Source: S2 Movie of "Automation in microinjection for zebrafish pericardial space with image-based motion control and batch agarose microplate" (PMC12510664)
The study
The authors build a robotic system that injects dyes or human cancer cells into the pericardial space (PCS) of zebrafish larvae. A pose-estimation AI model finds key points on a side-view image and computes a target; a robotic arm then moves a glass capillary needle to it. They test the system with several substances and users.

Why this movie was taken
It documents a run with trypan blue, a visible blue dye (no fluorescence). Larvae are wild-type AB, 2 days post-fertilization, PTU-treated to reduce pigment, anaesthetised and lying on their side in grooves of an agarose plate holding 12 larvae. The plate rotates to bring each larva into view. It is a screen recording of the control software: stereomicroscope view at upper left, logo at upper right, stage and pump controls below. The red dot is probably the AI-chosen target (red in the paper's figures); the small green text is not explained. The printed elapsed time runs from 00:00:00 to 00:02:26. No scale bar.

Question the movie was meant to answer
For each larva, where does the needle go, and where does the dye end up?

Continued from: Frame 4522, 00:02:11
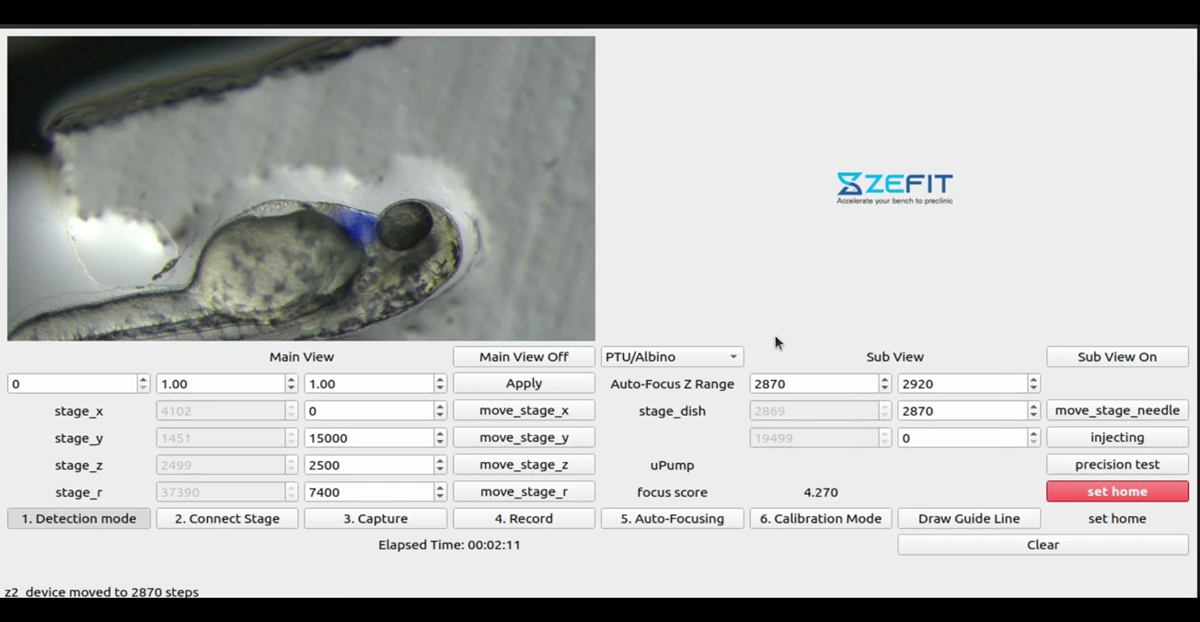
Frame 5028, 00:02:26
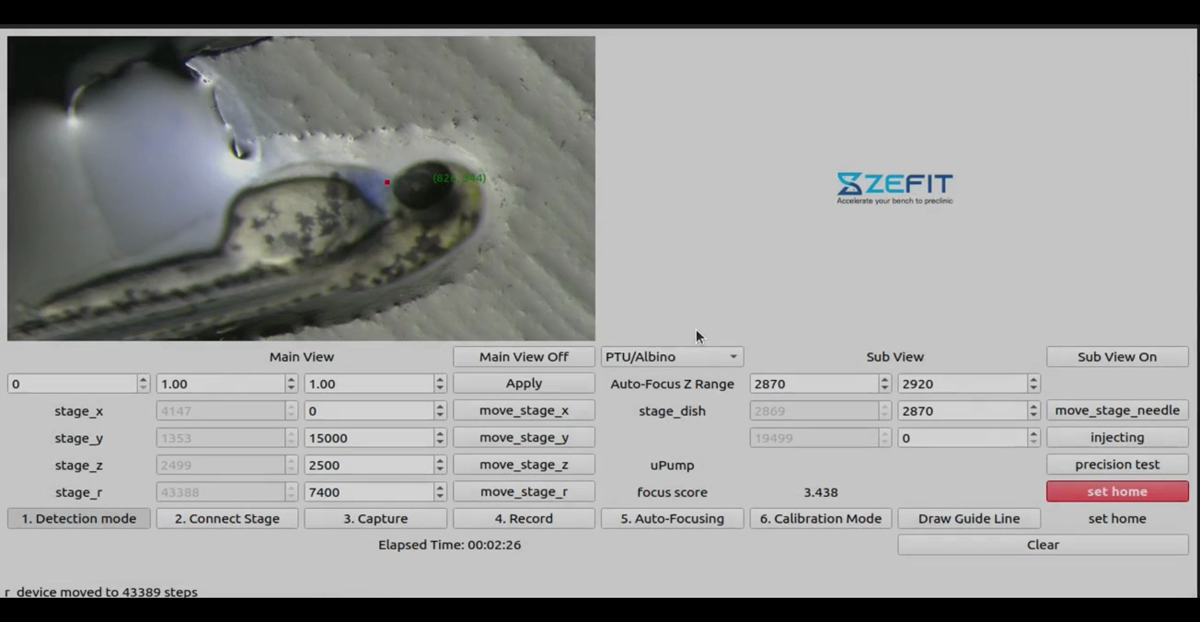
The first larva has come back into view, still carrying trypan blue around its heart about 2 min 20 s after injection. The plate has advanced twelve equal steps, and the branched melanophores on the yolk and the blue patch beside it match that animal and its well. Dye now fills the gap between yolk and eye more evenly than at 00:00:10, while the yolk and trunk remain visibly unstained. Compared at the same focus setting and before the screen dims, the gap keeps about four fifths of its blue density. The punctured pericardial wall has therefore probably retained most of the dose for minutes, while the dye has mixed through the fluid. The small loss could be slow leakage, uptake or a difference in focus. The outside blue predates injection, so it does not show leakage, though it could hide some.

Before this, the twelfth larva was undyed at 00:02:19. Blue began to enter the gap at 00:02:20 and formed a compact wedge by 00:02:21, with the needle still in place; the wedge then widened as the axis withdrew at 00:02:22. It kept that dye as the plate turned, with no evident plume, again favouring pericardial delivery.

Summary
The pericardial space is a fluid-filled sac that lets the larval heart move, so dye delivered through its thin wall should pool between yolk and eye. In the first larva, this region was clear at 00:00:00. The needle pushed head and yolk aside from 00:00:04, the tissue began to slip back while the needle was held still, and a trypan blue wedge filled the gap at 00:00:06. This was too fast for diffusion across tissue and probably pump-driven. All twelve larvae followed the same sequence: needle at rest, no dye for about half a second or more, then dye within a fraction of a second while the needle was still in place (larva two 00:00:19, three 00:00:30, four 00:00:42, five 00:00:54, six 00:01:07, seven 00:01:18, eight 00:01:31, nine 00:01:45, ten 00:01:56, eleven 00:02:09, twelve 00:02:20). Where deformation was followed, the flexible body dented before dye showed, then largely recovered. Yolks stayed unstained and no plume was evident. At 00:02:26, after twelve equal plate steps, the first larva returned still carrying dye, so its punctured wall probably held most of the dose for over two minutes.

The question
The movie answers most of it. The needle comes from the dorsal side, slants across the flank that faces the camera and along the front of the yolk, and ends at the dye; its fine shaft is clearest in the fourth larva at 00:00:41 and the fifth at 00:00:54. In eleven of twelve larvae the dye ends up as a wedge between yolk and eye, around the presumed heart position. In the third (00:00:30 to 00:00:34) a denser lobe also lies farther back under the front of the yolk, so part of that dose may be in the perivitelline space. The tip inside the tissue is not resolved, so the moment of entry is inferred from denting, axis position and dye. One side view gives no depth, and the heart is unresolved, so pericardial placement is very likely but unproven.

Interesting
1. The first larva kept about four fifths of its blue density over about 2 min 15 s, and the dye became more even. The wall may recoil around the puncture or close the wound; I am fairly sure of retention, unsure of mechanism. A fluorescent dextran, imaged for hours with a labelled pericardial wall, would measure leakage and closure.

2. The wedge grew by about half in the ninth larva and by a quarter in the seventh as the needle withdrew, without refocusing, but hardly at all in the first and eighth. Re-expansion of the compressed sac fits this better than stirring by heartbeats alone, because the growth follows needle withdrawal; confidence is moderate. High-speed imaging with the heart beating or reversibly stopped would separate them.

3. The third larva's dye lay on both sides of the front of the yolk, whereas the fifth larva's stopped at a dark partition beside an unusually wide clear space. The needle may have crossed both compartments in the third, or its pericardium may fold over the yolk; I cannot tell which. Optical sections with a labelled pericardium and yolk membrane would decide.

4. Larvae differ in yolk pigment: the first has many branched melanophores, the third and eighth fewer. They may differ in developmental stage or PTU onset. Staging each larva and varying PTU start time would test this, and whether stage alters injection depth.

